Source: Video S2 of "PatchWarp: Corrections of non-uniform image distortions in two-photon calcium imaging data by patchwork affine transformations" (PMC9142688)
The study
The authors develop software that aligns the frames of long two-photon recordings from head-fixed, behaving mice. Step one (rigid) shifts each whole frame in x and y to match a template. Step two (warp) splits the field into overlapping patches and fits a separate affine transformation (translation, rotation, scaling, shearing) to each. They test each step on recordings from several cortical areas.

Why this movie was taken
It is an example for evaluating the second step. Neuronal cell bodies in superficial posterior secondary motor cortex (pM2) are imaged through a glass window in a camk2-tTA:tetO-GCaMP6s transgenic mouse. GCaMP6s, shown in greyscale, is brighter when calcium rises. Both panels show the same recording: left, rigid correction only; right, rigid plus warp correction (8 × 8 patches). The session lasted 118 min at about 29 Hz; images are smoothed in time (Gaussian, σ = 11,600 frames, roughly 6.7 min), so brief calcium events are blurred. The movie is sped up; clock in minutes at bottom left. No scale bar.

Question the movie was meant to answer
Over the session, how do the positions and shapes of structures behave across the field, and do the two panels differ?

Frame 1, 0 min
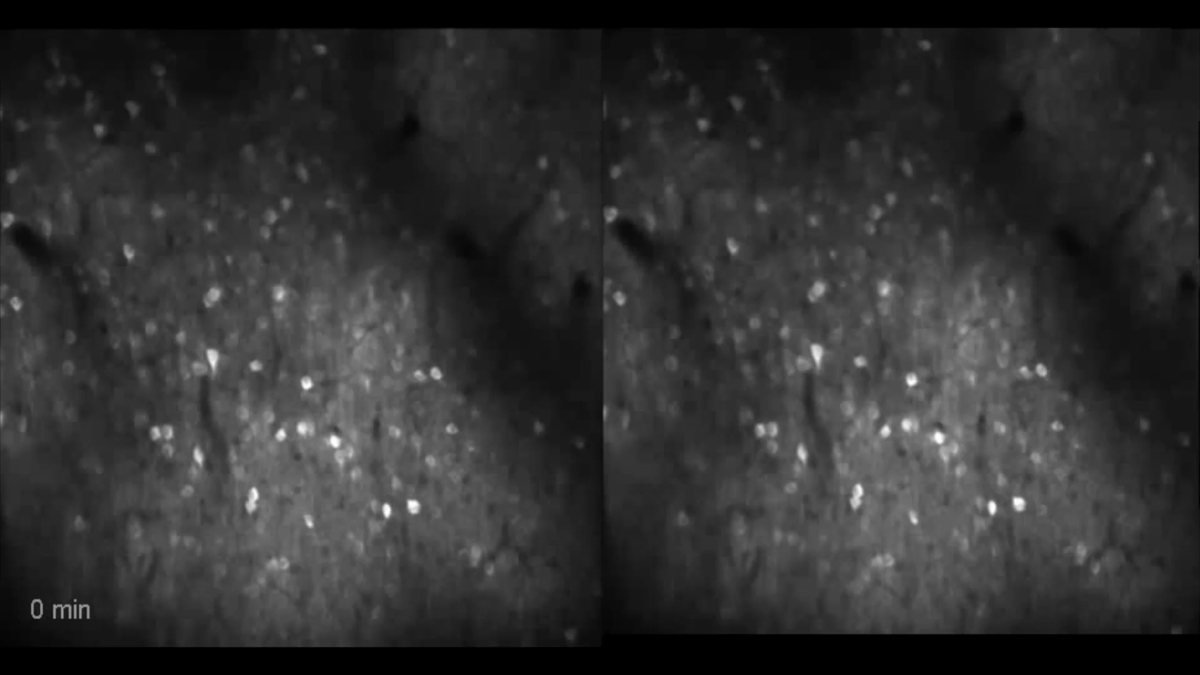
Excitatory neurons in superficial pM2 make GCaMP6s under camk2-tTA control, and their cell bodies stand out against a diffuse glow of neuropil, the out-of-focus mesh of dendrites and axons around them. Spiking opens voltage-gated calcium channels, calcium binds the sensor, and fluorescence rises. A cell's brightness depends on recent activity, pooled by the smoothing, and also on how much sensor it expresses, so the few brightest somata are not necessarily firing now. Several cells look like rings, as expected when the sensor stays out of the nucleus (in related GCaMP6 mice most cells do this, PMC8060029); the most uniformly bright ones may have sensor in the nucleus, or be cut off-centre. Blood vessels carry no sensor and appear as dark, tapering channels; the broad dim bands are probably shadows of larger vessels at the surface, where blood absorbs and scatters light.

The brain is soft and only partly held by skull and window. Posture, vessel volume and fluid balance could slowly shift or strain it, and unevenly, which no single whole-frame shift can undo. The cells and vessels therefore serve as landmarks for deformation.

At the start, both panels show the same cells and vessels in nearly the same arrangement. Beyond a small overall offset, the tissue is about 0.4% more compact in the rigid-only panel than in the warped one, so warping is already stretching this frame slightly. One frame cannot reveal drift.

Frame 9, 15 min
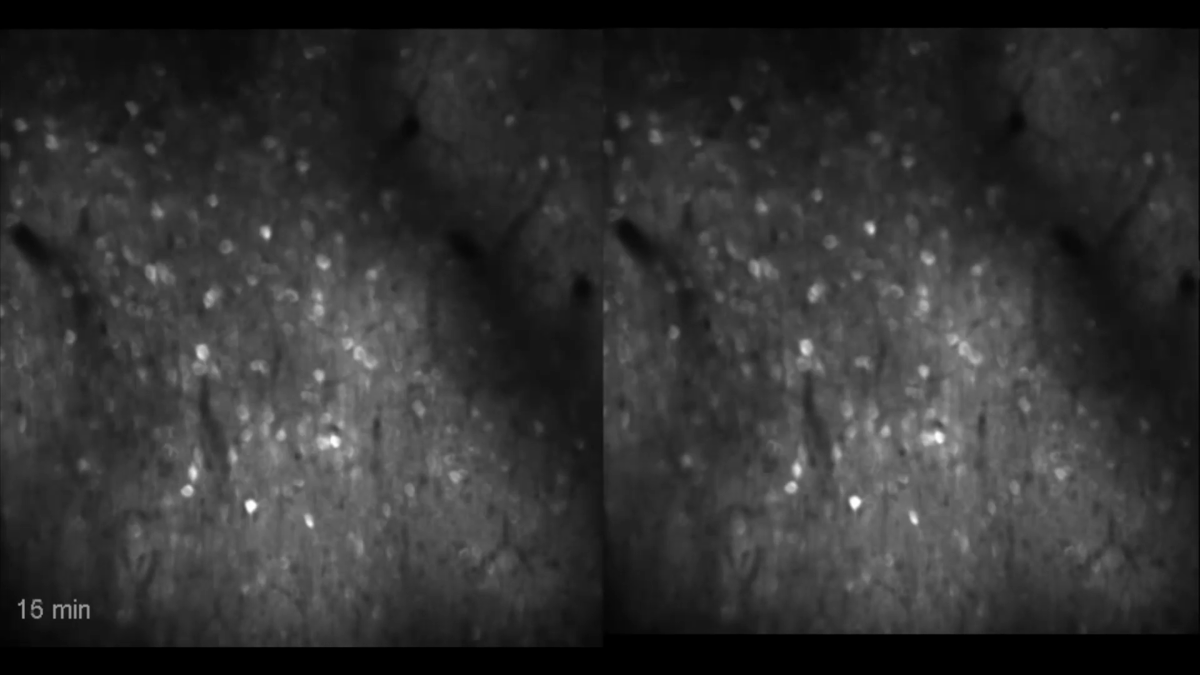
Different excitatory neurons are now carrying high calcium, while the tissue holding them has hardly moved. The bright pair low in the field at 0 min dimmed within a few minutes, and somata that were faint nearer the large vessel's shadow and upper centre now stand out, many as rings. One neuron below the central vessel brightened by 5 min, faded by 10 and returned by 15. That reversal fits waxing and waning firing, probably as the mouse's behaviour changed, better than one-way drift through the focal plane or bleaching.

Above that vessel, the wedge-shaped soma seems to have become a round one slightly to one side. The vessel itself is still, so a neighbour has lit up instead.

Which cells are bright is almost unrelated from one frame to the next, about 2 min later. A 6.7 min average could not change so fast, so each frame probably pools less time than stated, and the intervals between frames are largely unseen.

Vessels and persistent cells keep their places to the eye in both panels. Measured across the rigid-only field, the landmarks have spread by only about 0.1%, a small fraction of a soma even at the edges, so any strain is just beginning.

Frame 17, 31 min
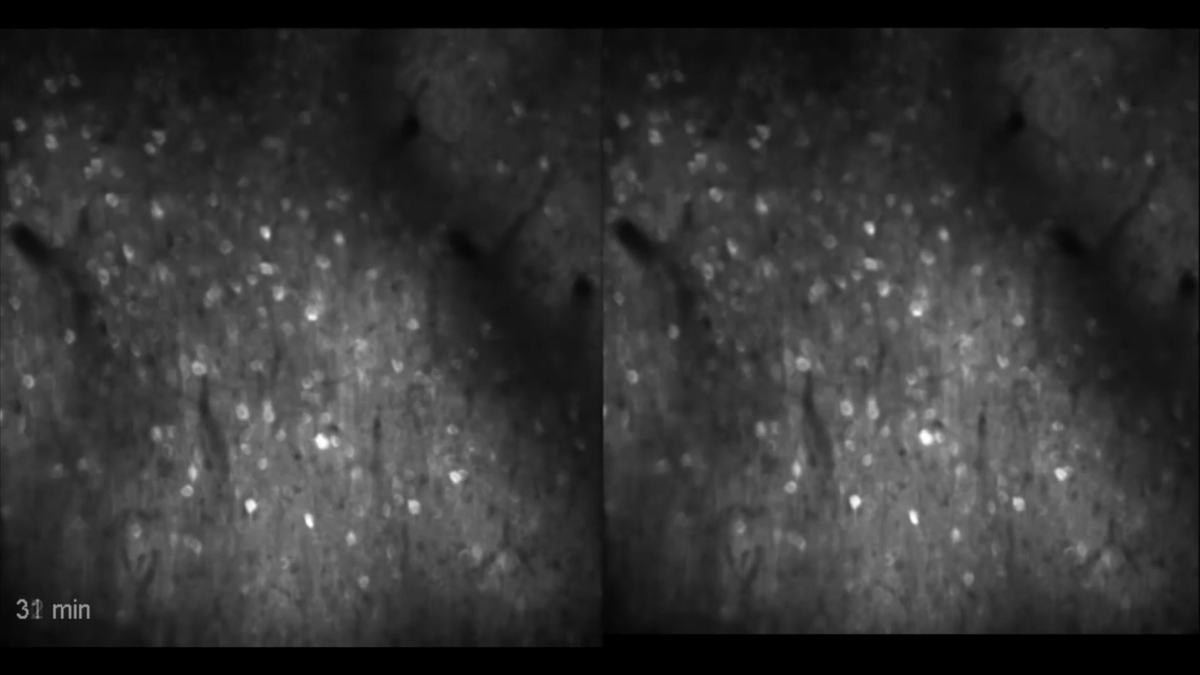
The excitatory neurons keep trading places as the most active cells, while the layer holding them only creeps. By about 18 min, two somata beside the central vessel, one at its upper end and one at its lower, had become the brightest in the field; by 21 min both had dimmed. The upper one is a third cell: an elongated soma on the vessel's other flank, about two soma widths from the wedge-shaped one, which stayed dim at that moment. At least four neurons therefore crowd this end of the vessel, and each brightens on its own.

A touching pair to the other side of the vessel, bordering a small dark vessel, also takes turns: one partner leads at 15 min, both are bright at 25, and the other leads at 31. A soma below the vessel nearly disappears by 29 min and returns by 31. Probably each cell's firing rate is changing with the mouse's behaviour; focal drift should affect neighbours together.

The tissue in the rigid-only panel has now spread about 0.26% since the start, too little to see directly but smooth across the field. The warped panel has spread about half as much.

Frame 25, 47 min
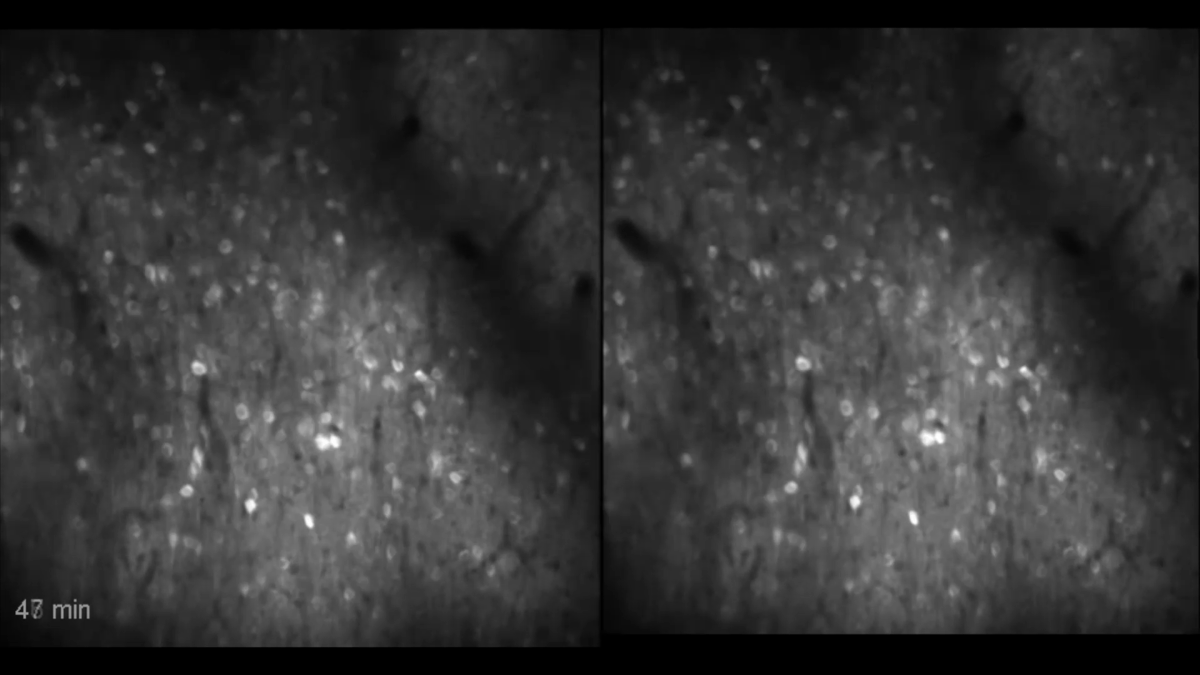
The excitatory neurons keep passing high calcium among themselves, within a layer that is very slowly spreading. At the upper end of the central vessel, the elongated flank cell brightened at 33–35 min. A round soma that had dimmed at 33 recovered by 39, shone with a second round cell just above it at 41, and appeared beside the wedge-shaped soma at 45. By 47 the first round cell was again the brighter. Seeing them together shows that these are separate neurons, as guessed earlier, not one cell moving.

Both members of the touching pair dimmed at 33 min, recovered by 37, then differed, with only one bright at 45, and are now about equally bright. Shared dimming alone could reflect focus, but other somata were bright at 33, and one low in the field peaked at both 33 and 41 with a lull between. Such out-of-step, reversible changes probably follow each cell's firing, perhaps with the mouse's behaviour, which we cannot see.

Landmarks still look fixed from frame to frame, but in the rigid-only panel the accumulated spread is now about 0.4%, growing steadily. In the warped panel it has nearly stopped, at about 0.16%, so the patches are absorbing most of the change.

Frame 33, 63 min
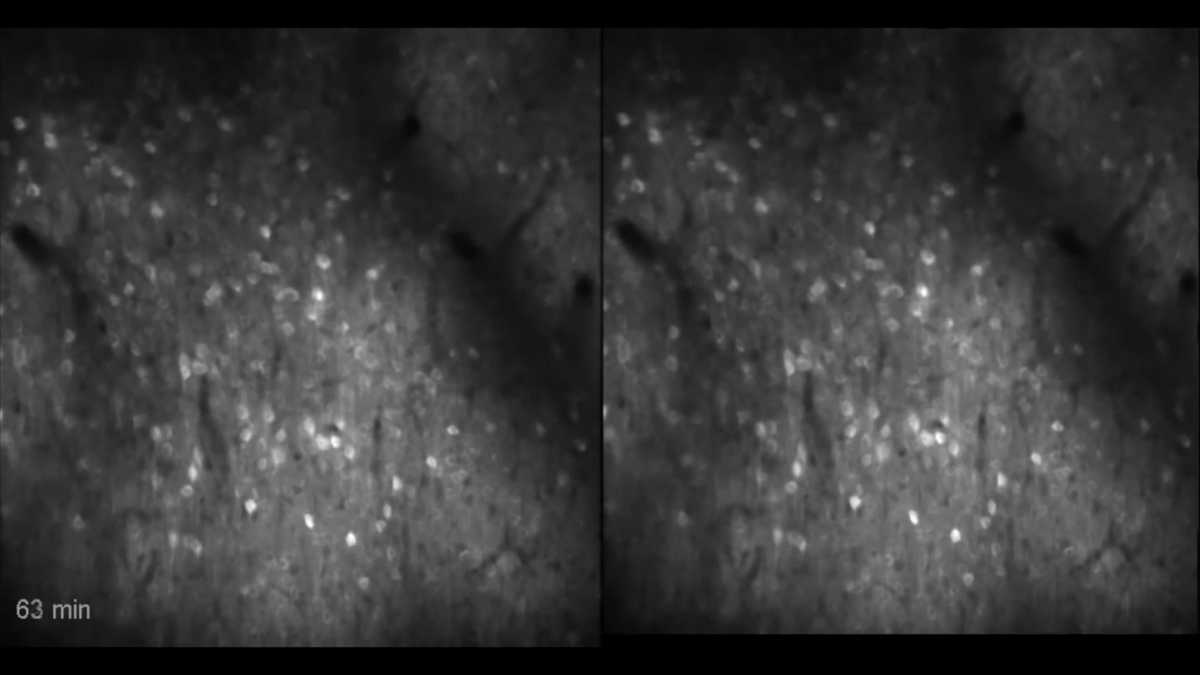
The excitatory neurons keep handing high calcium from one to another, and the sequence argues strongly for separate firing histories. At the upper end of the central vessel, the first round soma dimmed by 49 min and recovered by 53. The elongated cell on the other flank flared at 55, while the wedge-shaped soma stayed dim; the upper round cell led at 57 with the wedge beside it. By 61 the wedge and upper round cell were dark, as the elongated cell was recovering. A spindle-like soma beside the vessel's lower end was strongest at 53 and stayed bright to 57.

Low in the field, one bright soma dimmed at 55, recovered by 59, dimmed at 61 and returned at 63. Its near neighbour brightened by 55 and stayed bright throughout. Focal drift or bleaching would hardly dim one cell twice beside a steady one.

The tissue in the rigid-only panel has now spread about 0.5% since the start, while the warped panel has held near 0.16%. The branching vessel low in the field has grown clearer gradually since the start rather than suddenly. A slow depth shift could contribute, which in-plane warping could not undo, or brighter tissue around it.

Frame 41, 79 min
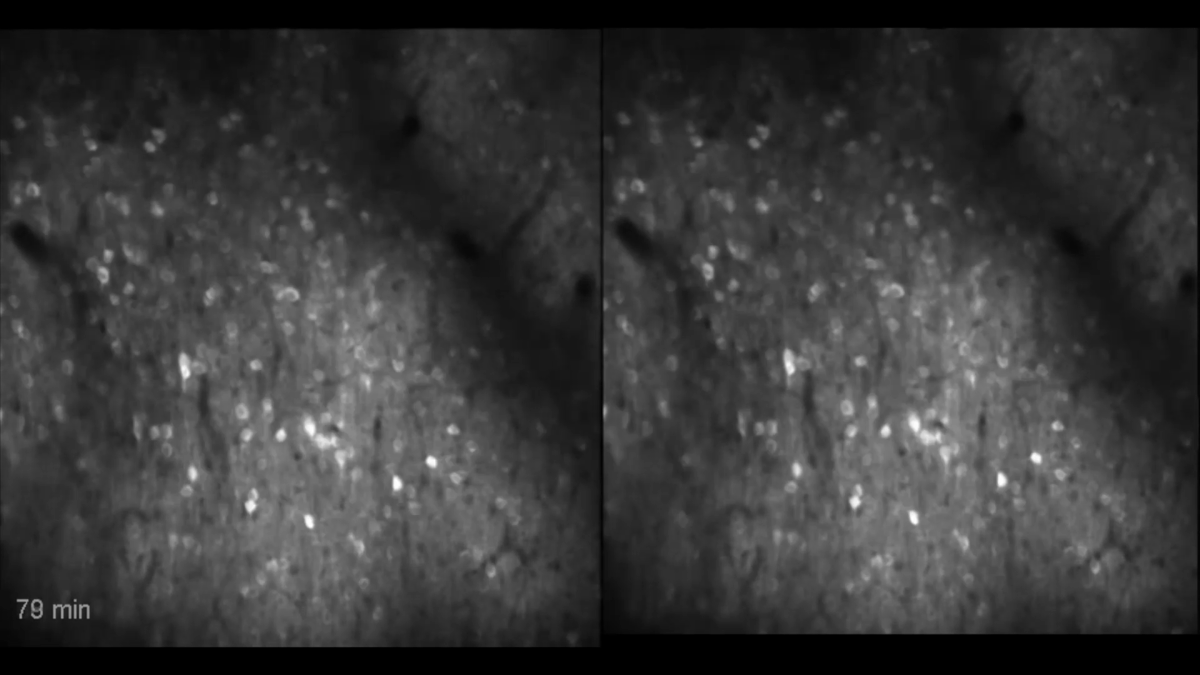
The excitatory neurons keep trading high calcium, and cells close together do not simply act as one. In an off-centre group between the touching pair and the large vessel's shadow, one soma led at 71 min and its neighbour at 77, with both weaker at 73–75. Of the low pair, one soma faded at 71, recovered at 73–75, dimmed somewhat by 77 and was bright at 79, while its neighbour was dim at 77–79. Shared inputs could recruit sets of neurons, but two episodes with different leaders are weak evidence for it.

Beside the central vessel's lower end, the spindle-like soma flared at 65, dimmed at 69, returned at 71–75 and then fell. At the upper end, the wedge-shaped cell lit at 73 with the round cell above it, and the elongated cell on the other flank flared alone at 79.

Near the tapering vessel at the field's edge, several somata brightened by 79 as others faded. Activity probably explains this, although a slight local depth shift remains possible.

In the rigid-only panel the spread since the start has reached about 0.6%, steady and field-wide; in the warped panel it remains near 0.17%. By now the two panels match almost exactly in scale, so warping has little left to do on these mid-session frames.

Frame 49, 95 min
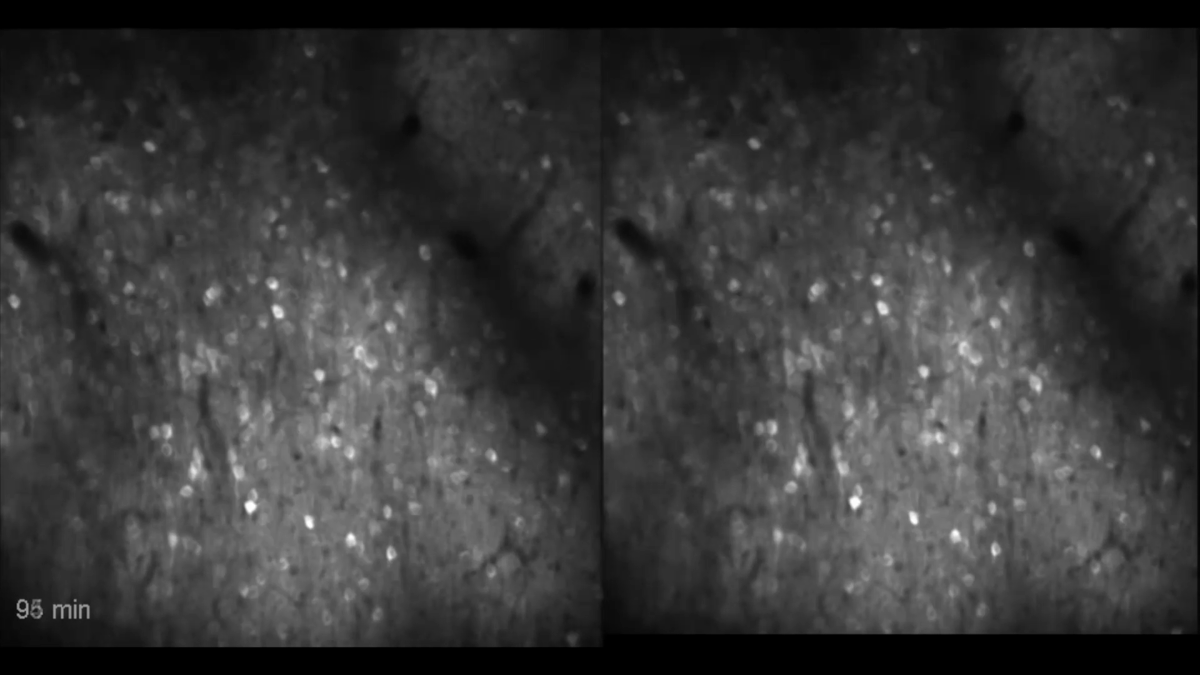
The excitatory neurons keep exchanging high calcium, and neighbouring groups can be active together without being locked together. The off-centre group near the large vessel's shadow is bright at 81 min, mostly dim at 87 and bright again at 89; in between, at 85, only one of its members was up. The touching pair beside the small dark vessel is also strong at 81 and 89 and weak at 87, but both its cells were bright at 85 without the whole group. These overlaps could reflect shared inputs or behaviour we cannot see, or just chance among many cells.

At the central vessel's upper end, the two round somata lead at 85, the elongated flank cell is strong at 87–89, and the wedge-shaped cell is moderately bright at 93–95. Low in the field, one soma nearly vanishes at 87 and recovers by 89 while its neighbour stays bright, so a shared focus change is unlikely to explain it.

Somata beside the tapering vessel faded after 79 and partly returned at 87, favouring activity over depth shift. The central vessel keeps its contrast and width, although a cell on its flank brightens at 93–95.

The rigid-only tissue has spread about 0.74% since the start; the warped panel stays near 0.2%.

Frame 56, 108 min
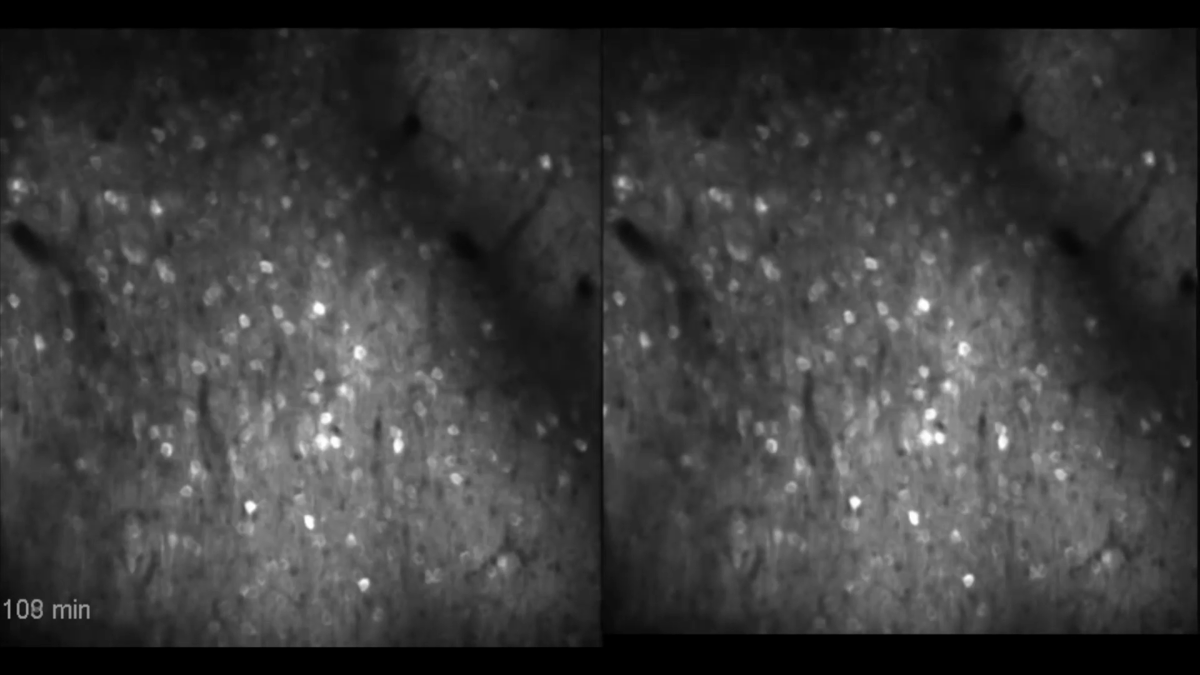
The excitatory neurons keep trading high calcium right through this stretch. At the upper end of the central vessel, the round soma brightens with its wedge-shaped neighbour by 99 min, the upper round cell flares strongly at 101, and the group fades by 103. The round and wedge-shaped cells return at 107 with the elongated flank cell. Only the round one stands out at 108. Along the vessel's lower flank, one soma dims by 97–101, recovers at 103 and again at 107, then fades.

The cluster beside the small dark vessel, which includes the touching pair, peaks at 99 and again at 107, when the upper-end group is also up. It stays bright at 103 without that group, and different members lead each time, so any joint recruitment is loose. A soma in the upper centre flares only at 108 within this stretch. The one just below the central vessel stays bright throughout, probably through sustained firing, since that cell faded earlier.

The central and branching vessels keep their contrast, so there is no sign of a sudden depth change. The tissue in the rigid-only panel continues to spread, to about 0.9% since the start, moving outward from the lower centre; in the warped panel the total remains near 0.23%.

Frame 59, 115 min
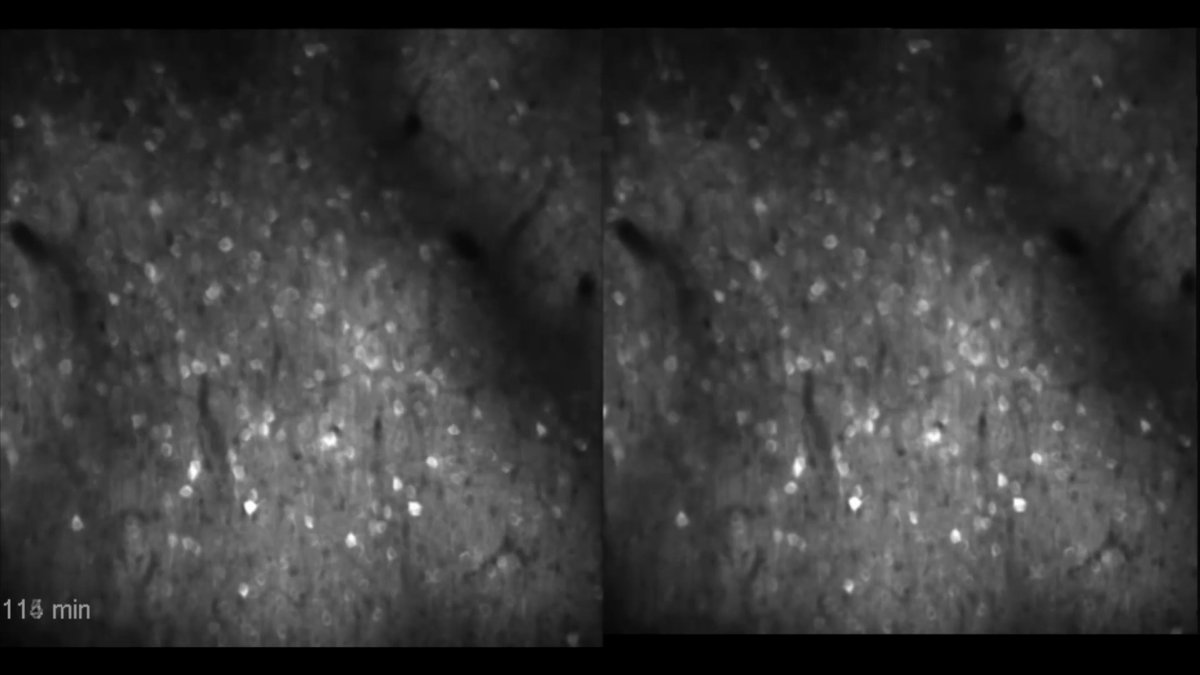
The excitatory neurons make another rapid handover of high calcium near the session's end, within a layer that keeps spreading slowly. The cluster beside the small dark vessel fades by about 110 min as a row of somata in the upper centre brightens together. By about 112 that row has dimmed and two adjoining somata near the large vessel's shadow stand out; both fade by 115, when one compact patch of the small-vessel cluster is strong again. Such a partial return shows that the cluster's cells need not act together; whether they share inputs cannot be told from it.

Other cells keep longer time courses: the soma below the central vessel stays bright, one beside the vessel's lower flank brightens by 110 and remains so, and a low soma fades only by 115 as another flares.

The dark vessels look as they did at 108, so they give no sign of a sudden depth change. Across nearly two hours, though, the rigid-only field has stretched by about 0.95%. Tissue near opposite corners has moved apart by about half a soma width, too slowly to notice from frame to frame. The warped panel shows only about a quarter of that stretch, so its cells and vessels stay much closer to their starting places.

